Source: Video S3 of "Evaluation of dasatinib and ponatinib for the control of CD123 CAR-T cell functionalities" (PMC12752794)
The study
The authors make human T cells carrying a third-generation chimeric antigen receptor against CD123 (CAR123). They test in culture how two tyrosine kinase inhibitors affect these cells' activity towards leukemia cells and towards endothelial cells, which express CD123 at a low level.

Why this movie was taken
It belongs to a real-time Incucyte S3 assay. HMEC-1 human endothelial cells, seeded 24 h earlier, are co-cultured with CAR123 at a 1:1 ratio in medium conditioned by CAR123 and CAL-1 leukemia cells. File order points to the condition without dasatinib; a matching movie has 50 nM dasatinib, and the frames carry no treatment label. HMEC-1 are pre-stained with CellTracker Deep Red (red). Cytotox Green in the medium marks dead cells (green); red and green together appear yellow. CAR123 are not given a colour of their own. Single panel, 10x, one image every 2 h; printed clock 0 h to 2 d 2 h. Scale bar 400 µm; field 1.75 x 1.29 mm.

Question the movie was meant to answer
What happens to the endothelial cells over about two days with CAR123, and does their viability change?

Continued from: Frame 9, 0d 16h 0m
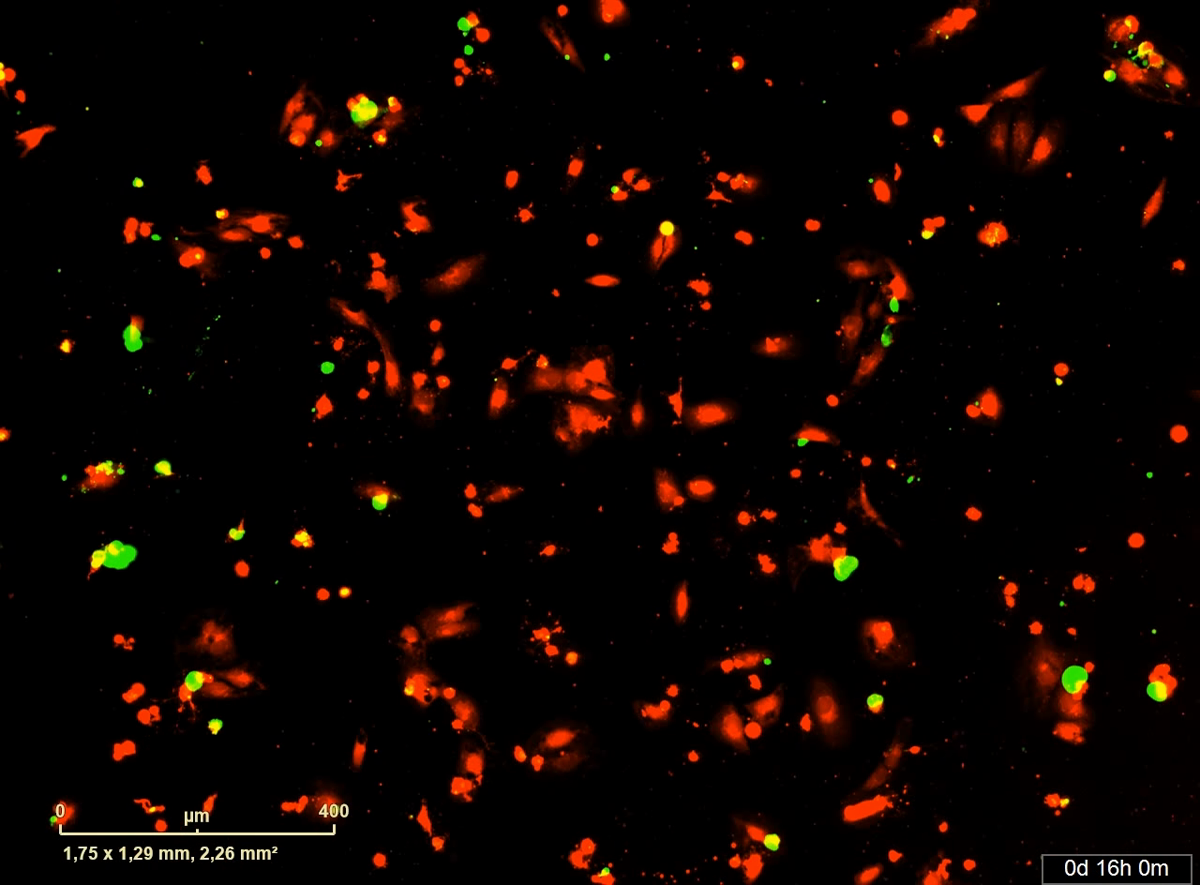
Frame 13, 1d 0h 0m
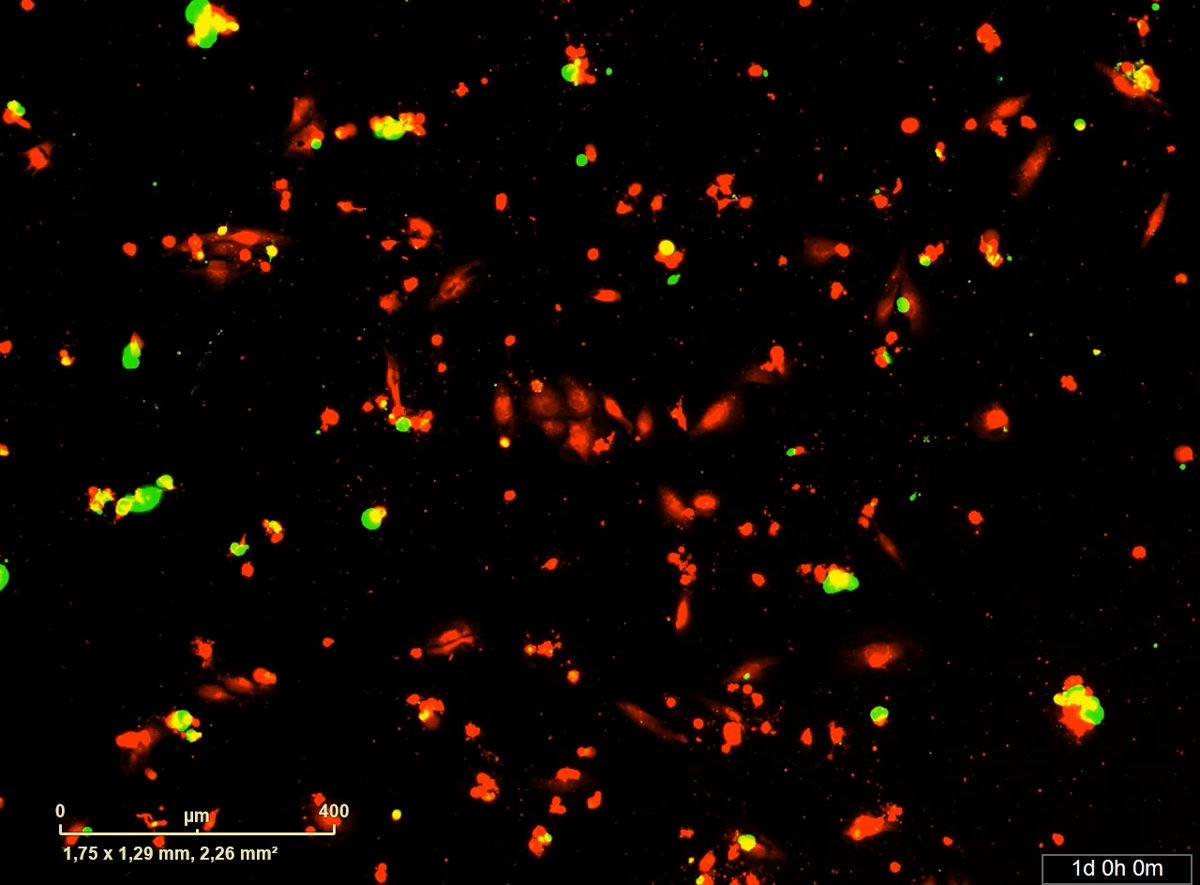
The endothelial layer has passed from patchy injury to broad loss of adherent cells. A curved chain low and left of centre broke up by about 20 h into compact, fragmenting HMEC-1, and the fan below the central island is now mostly round bodies. Another thin, spread cell left of centre vanished between 22 h and 24 h, leaving only a small ball nearby. Repeated sublethal hits from CAR123, cytokine stress and lost anchorage could combine to cause such losses; none can be separated here.

Cytotox now overlaps CellTracker more often: double-positive area has about doubled since 16 h, to 14% of CellTracker area. The capped spindle left of centre shrank to a small double-positive body, consistent with late membrane rupture after apoptosis. However, clumps inflate this rise: one drifted onto the collapsing lower-right island, and another newly appeared at the top edge.

The central island has re-spread into several smooth, adjoining cells, so its frayed margins were not a lasting loss. Survivors persist, but dim, spread cytoplasm has fallen to little more than half its starting extent.

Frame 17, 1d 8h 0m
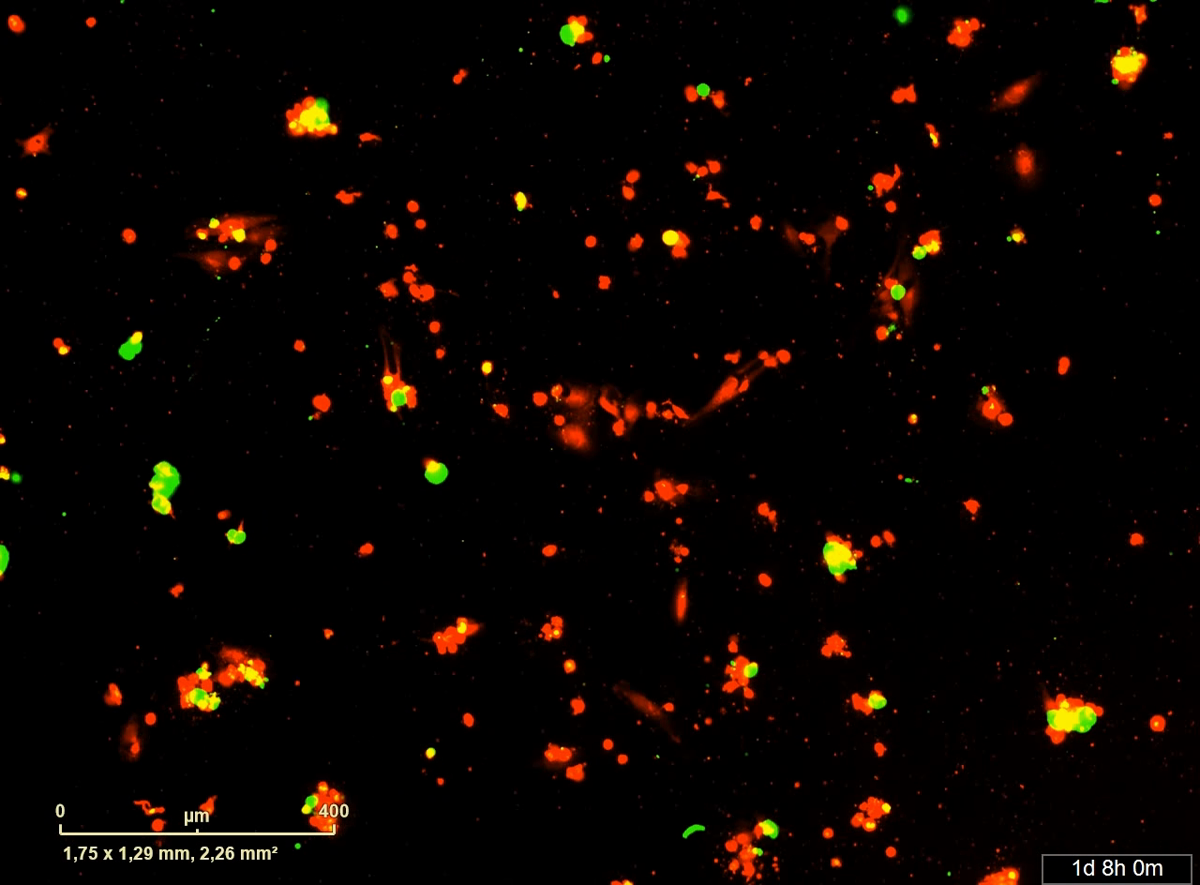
The remaining endothelial cells are failing one island at a time, and detachment again runs ahead of membrane rupture. Since 24 h dim, spread cytoplasm has shrunk by about a quarter, while Cytotox-positive area has grown by only about 5%. In some cells Cytotox does accompany collapse. The spread HMEC-1 with a central slit in the lower layer held its shape until 28 h, turned ragged with a Cytotox spot by 30 h, and was a cluster of small round bodies by 32 h. Blebbing apoptosis would look like this, although an adhering dead fragment could supply the spot. The central island's recovery proved temporary: it has thinned to a few faint cells among round bodies, leaving one neighbour drawn out as a long spindle.

Dead material is also gathering. Double-positive clumps reached a lower-left chain while its cells were still spread; by 32 h clumps and collapsing cells had merged. Another clump joined a rounding cell in the upper left. Activated CAR123 may be clustering and pulling debris together, but convection and sticky DNA could too. Merging means that clump number underestimates deaths. Scattered spindles still adhere, so the loss is incomplete.

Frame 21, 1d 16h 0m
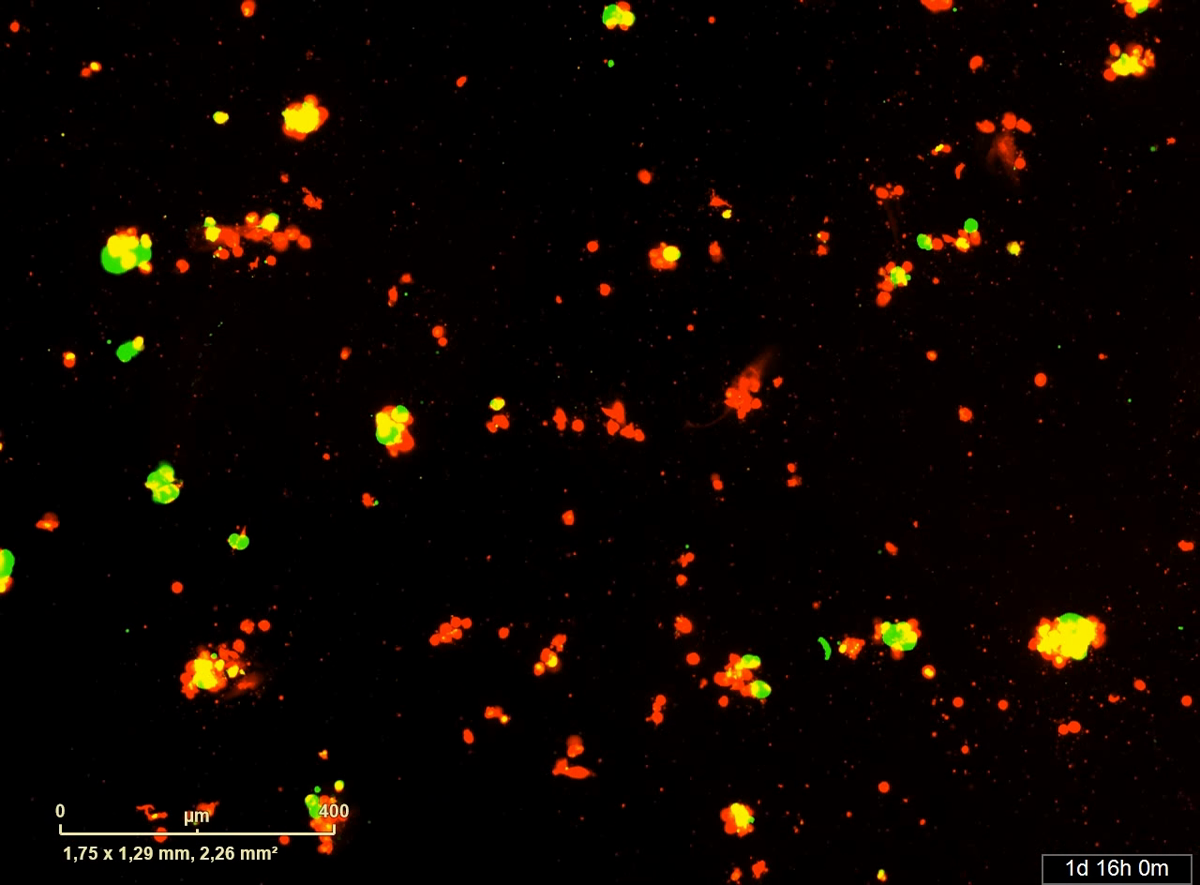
The endothelial layer has almost completely lost its adherent cells. The central island's last faint, spread cells had become a row of round bodies by 34 h and only a few remain now. Their spindle neighbour stayed anchored until 38 h, then gathered into a Cytotox-poor cluster with a faint trailing process. This again suggests apoptotic blebbing before membrane rupture. A spindle low in the layer vanished between 38 h and 40 h, and the upper-left cells lost their remaining spread cytoplasm and became round bodies, some Cytotox-positive.

One isolated round HMEC-1 shows Cytotox inside a CellTracker rim, better evidence of a permeabilised endothelial cell than an attached clump.

Detached cells are meanwhile aggregating: separate clumps in the lower right fused into one larger double-positive mass by 38 h, while others drifted. Unlabelled CAR123 may be bridging them, but sticky DNA and convection could suffice. Fewer scattered bodies therefore reflect merging and drift as well as breakdown, and Cytotox area still underrepresents the lost viability.

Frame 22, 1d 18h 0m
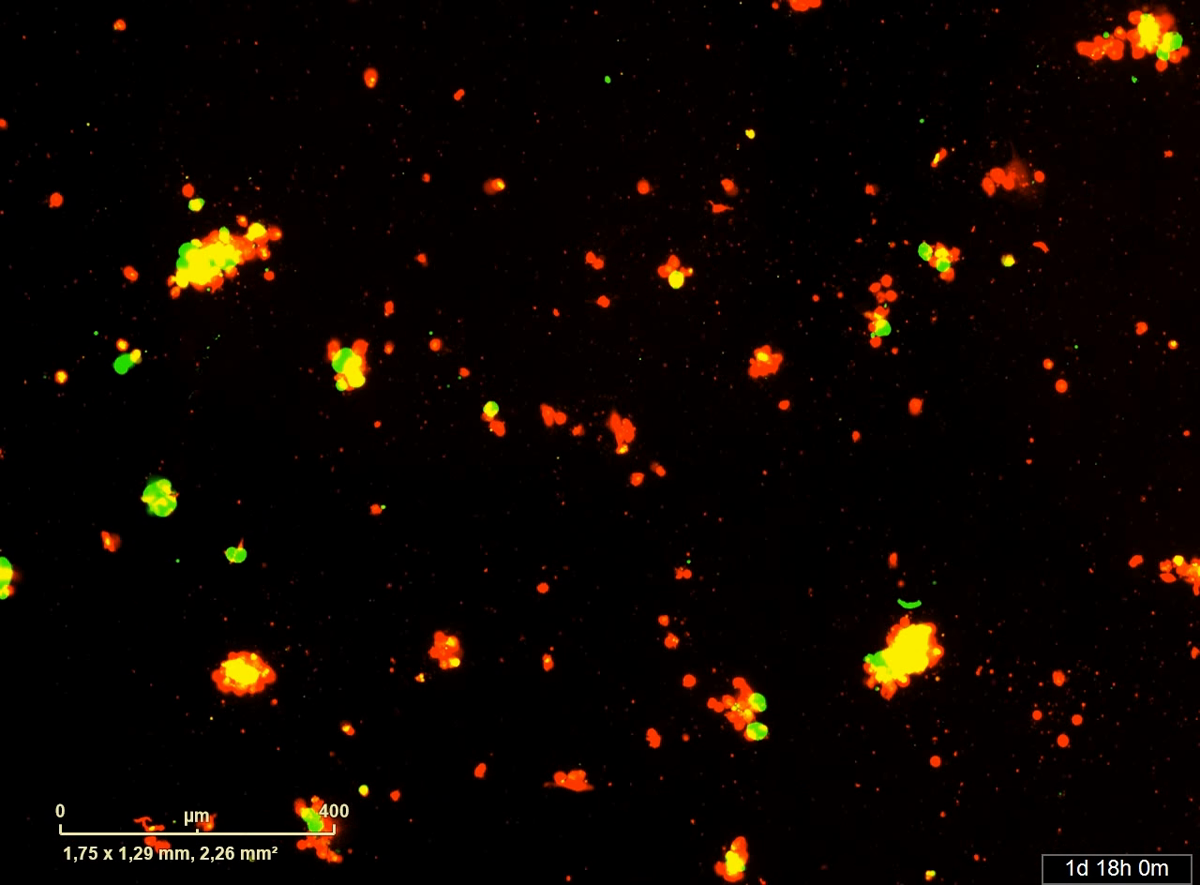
The endothelial cells have all but finished detaching, and this interval is mostly about their remains aggregating. The last spindle's cluster beside the former central island has lost its trailing process, shrunk to a compact mass and gained a Cytotox spot. That fits late membrane rupture after apoptotic collapse, though an attached dead fragment is possible. The lower-left cluster has likewise lost its last spread cytoplasm and become round with a Cytotox-positive core. Only faint, doubtful spread cytoplasm persists, beside round bodies in the upper right.

The large lower-right mass has apparently travelled over 200 µm and fused with two smaller clusters, and in the upper left two clumps and a row of round bodies have combined. Neighbouring clumps moved in different directions, so one uniform current is unlikely. Unlabelled CAR123 clusters may be dragging them together, but local convection and sticky DNA remain possible. Their brighter double-positive cores partly reflect stacked dead material, so they need not mean new killing.

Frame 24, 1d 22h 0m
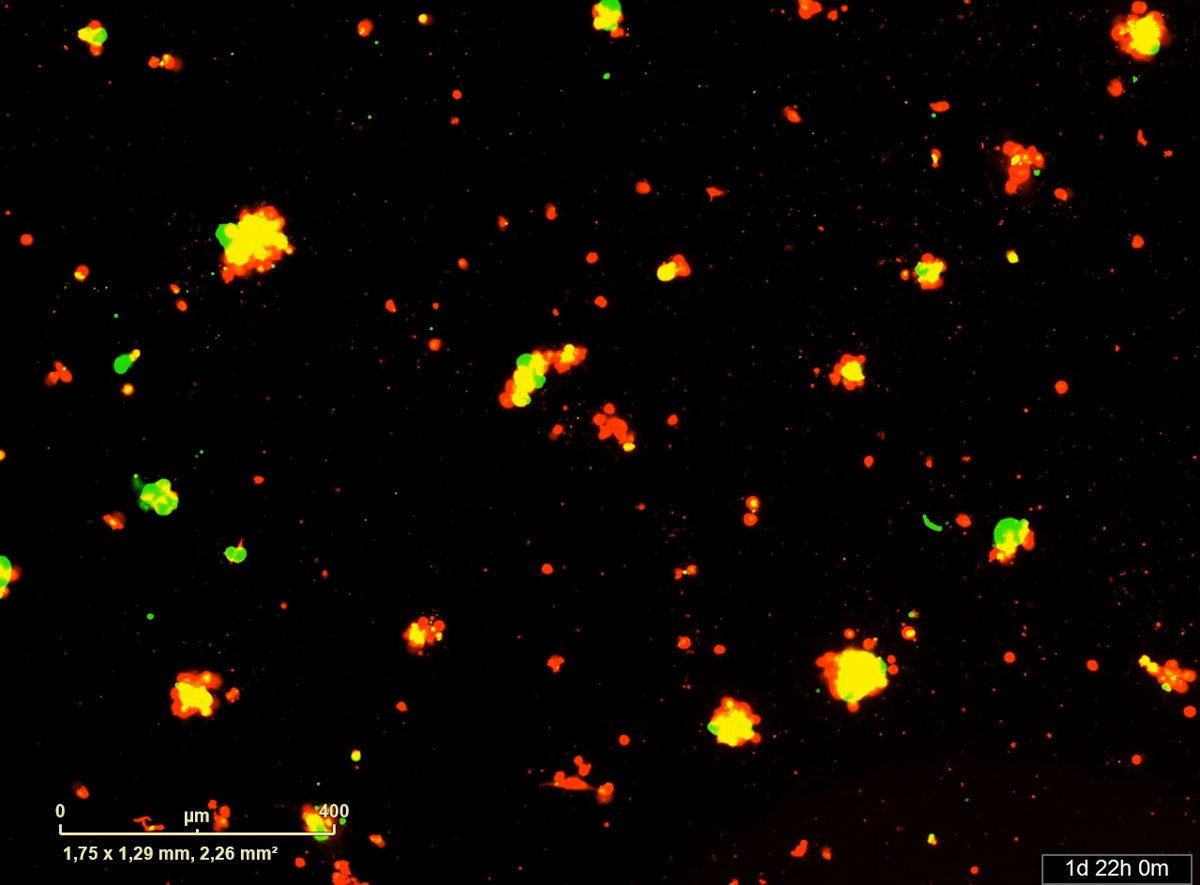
The endothelial cells' remains are now gathering into rounder masses, and the last traces of adhesion are going. In the upper left, the long clump became two-lobed by 1 d 20 h and round by 1 d 22 h. Two lower clusters apparently fused end to end, then also rounded up. Near the former central island, a clump from its left has apparently moved over 200 µm and joined a smaller one, making an elongated, two-part clump beside a ragged, Cytotox-poor cluster. The large lower-right mass contracted to a smooth ball first, then regained a fringe of small round bodies. Activated T-cell clusters held by LFA-1 and ICAM-1 could compact remains in this way, but passive cohesion would also round a clump, and unlabelled CAR123 cannot be confirmed.

Several Cytotox-positive bodies on the left stay fixed while clumps move, so selective motility or loose attachment matters more than whole-field drift. New clumps at the top edge and right may have drifted in, so their Cytotox need not mean local deaths.

The upper-right cells have lost their faint spread cytoplasm and gained Cytotox spots. I overlooked one possible survivor: low in the layer, a tapered, Cytotox-poor HMEC-1 stays put, though surrounded by round bodies.

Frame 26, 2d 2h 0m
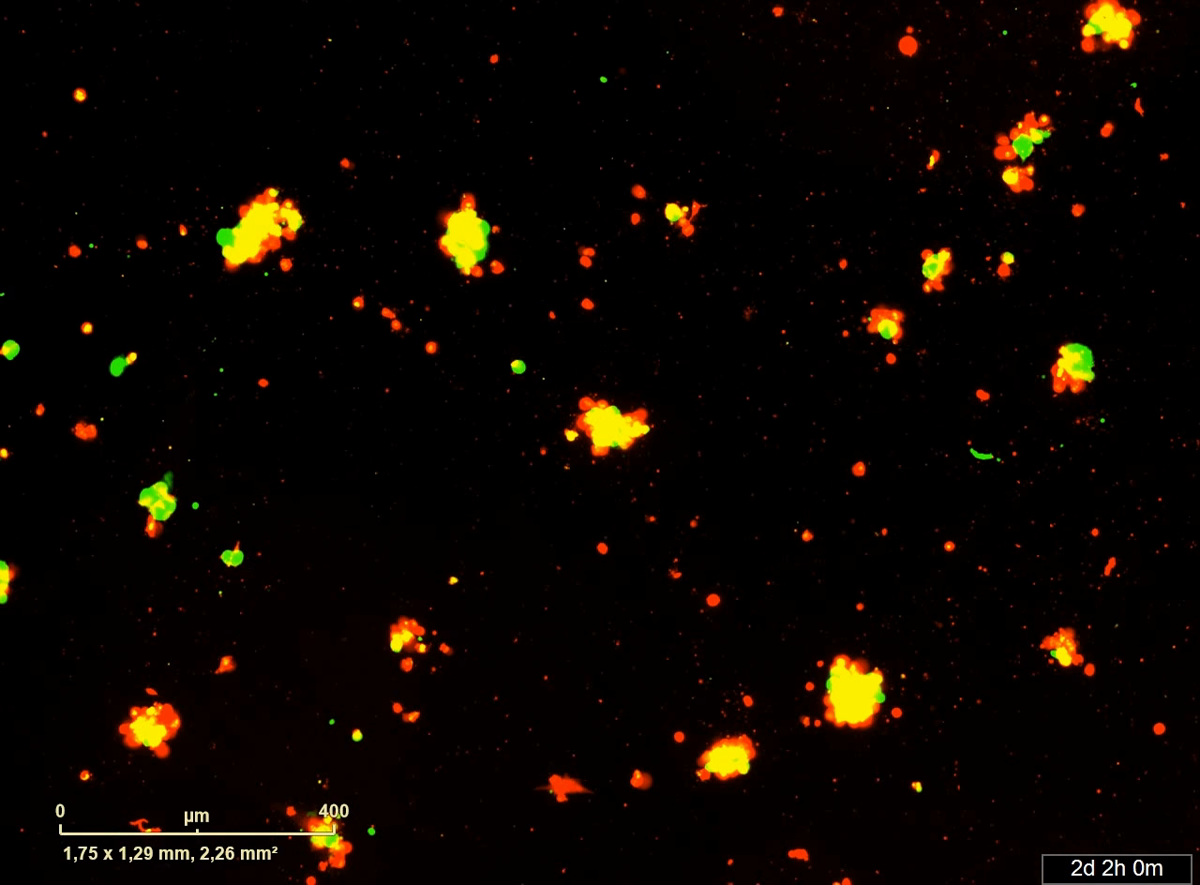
The endothelial cells' remains keep coalescing, with almost no adherent cells left. The two-part clump and the ragged, Cytotox-poor cluster beside it had joined by 2 d 0 h and formed one compact, double-positive mass by 2 h later. Its brightness therefore comes largely from pooled remains. Another large double-positive mass, at the upper edge at 2 d 0 h, has apparently moved about 0.3 mm into the layer in two hours, so its dead cells need not have died where it now lies. The rounded upper-left mass has lengthened again with almost unchanged area, so its rounding was a shape change that could reverse, with no sign of further growth.

Unlabelled CAR123 could still be moving this material. However, a thin Cytotox-positive curved fragment, probably inert debris, travelled the same general way as the clump beside it, so local flow probably contributes, while attached Cytotox-positive bodies on the left stayed in place. A Cytotox-positive body now overlies the upper-right cluster, perhaps after drifting in.

The lone tapered HMEC-1 remains anchored without clear Cytotox, though increasingly ragged, so its viability is doubtful. Endothelial survival has nearly collapsed over 50 h, but this movie alone cannot separate CAR killing from cytokine injury or test dasatinib's protection.

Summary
HMEC-1 endothelial cells survive by staying spread and anchored. Here they share medium with unlabelled CAR123 T cells, which can kill through perforin and granzymes when the CAR binds CD123, and with conditioned medium probably rich in IFN-γ and TNF-α. At 0 h nearly all cells were attached and Cytotox-negative, in a sparse layer. By 2 h one island had lost several cells, and dye-free holes and scalloped edges appeared; by 6 h more cells had contracted or shed particles. From 10 to 16 h, more cells rounded or fragmented, although several re-spread. By 24 h loss of adherent cells was broad; from 24 to 32 h spread cytoplasm fell by a quarter while Cytotox area grew only about 5%; by 40 h few spread cells remained. From 40 to 50 h, the remains fused into large double-positive masses. The sequence fits apoptosis followed by late membrane rupture, but no caspase, CAR signal or T cell was seen directly.

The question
The endothelial cells almost all lost adhesion over 50 h, and their viability fell severely. The movie answers this clearly for the outcome: compare the attached layer at 0 h, patchy injury at 6 and 16 h, near-complete loss of spread cells at 1 d 16 h, and mostly double-positive clumps at 2 d 2 h. Double-positive area rose from 2% to 43% of CellTracker area. It answers only partly how many died and when, because Cytotox also marks unstained cells, clumps hide individual cells, and some rounded bodies stay Cytotox-poor. In the matching movie, which file order assigns to 50 nM dasatinib, many cells are still spread at 50 h and the double-positive share is about 9%, although round and Cytotox-positive bodies accumulate there too. Culture stress common to both wells is therefore unlikely to explain the full loss. Dasatinib blocks LCK, CD3ζ and ZAP-70 phosphorylation in other CAR T cells (PMC6833279), so CAR-driven injury is a good candidate. But this is one field per condition, the other layer started denser, and without T-cell-free or conditioned-medium-only wells here, CAR killing and cytokine injury cannot be separated.

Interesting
First, HMEC-1 collapse preceded membrane rupture, often by hours (2–16 h, and again 24–32 h). Apoptosis is likely, and Cytotox may therefore report early injury late. I am fairly confident of the lag, less of its cause; a live caspase-3/7 reporter with a caspase inhibitor would test it.

Second, some retracted cells re-spread (8 h, 14–16 h). Endothelium may survive T-cell contacts and die only after repeated hits, as tumour cells do under cytotoxic T cells, where damage from one perforin hit decays with a half-life of about an hour (PMC8410835); images every 2 h cannot resolve that. Recovery is clear, T-cell involvement a guess: some dye-free holes closed, but one round hole stayed in its cell from 2 to 12 h, as a vacuole or lodged cell would. Labelled CAR123 and endothelial calcium or perforin-pore imaging every few minutes would count hits per death, with CD123-knockout HMEC-1 as control.

Third, remains coalesced into a few masses, mostly after 32 h, some moving 0.2–0.3 mm in two hours while attached bodies nearby stayed fixed. T-cell clusters could be gathering them, but sticky DNA and local flow are equally possible. Confidence is high for merging, low for mechanism; labelled T cells, LFA-1 blockade and DNase would distinguish these.

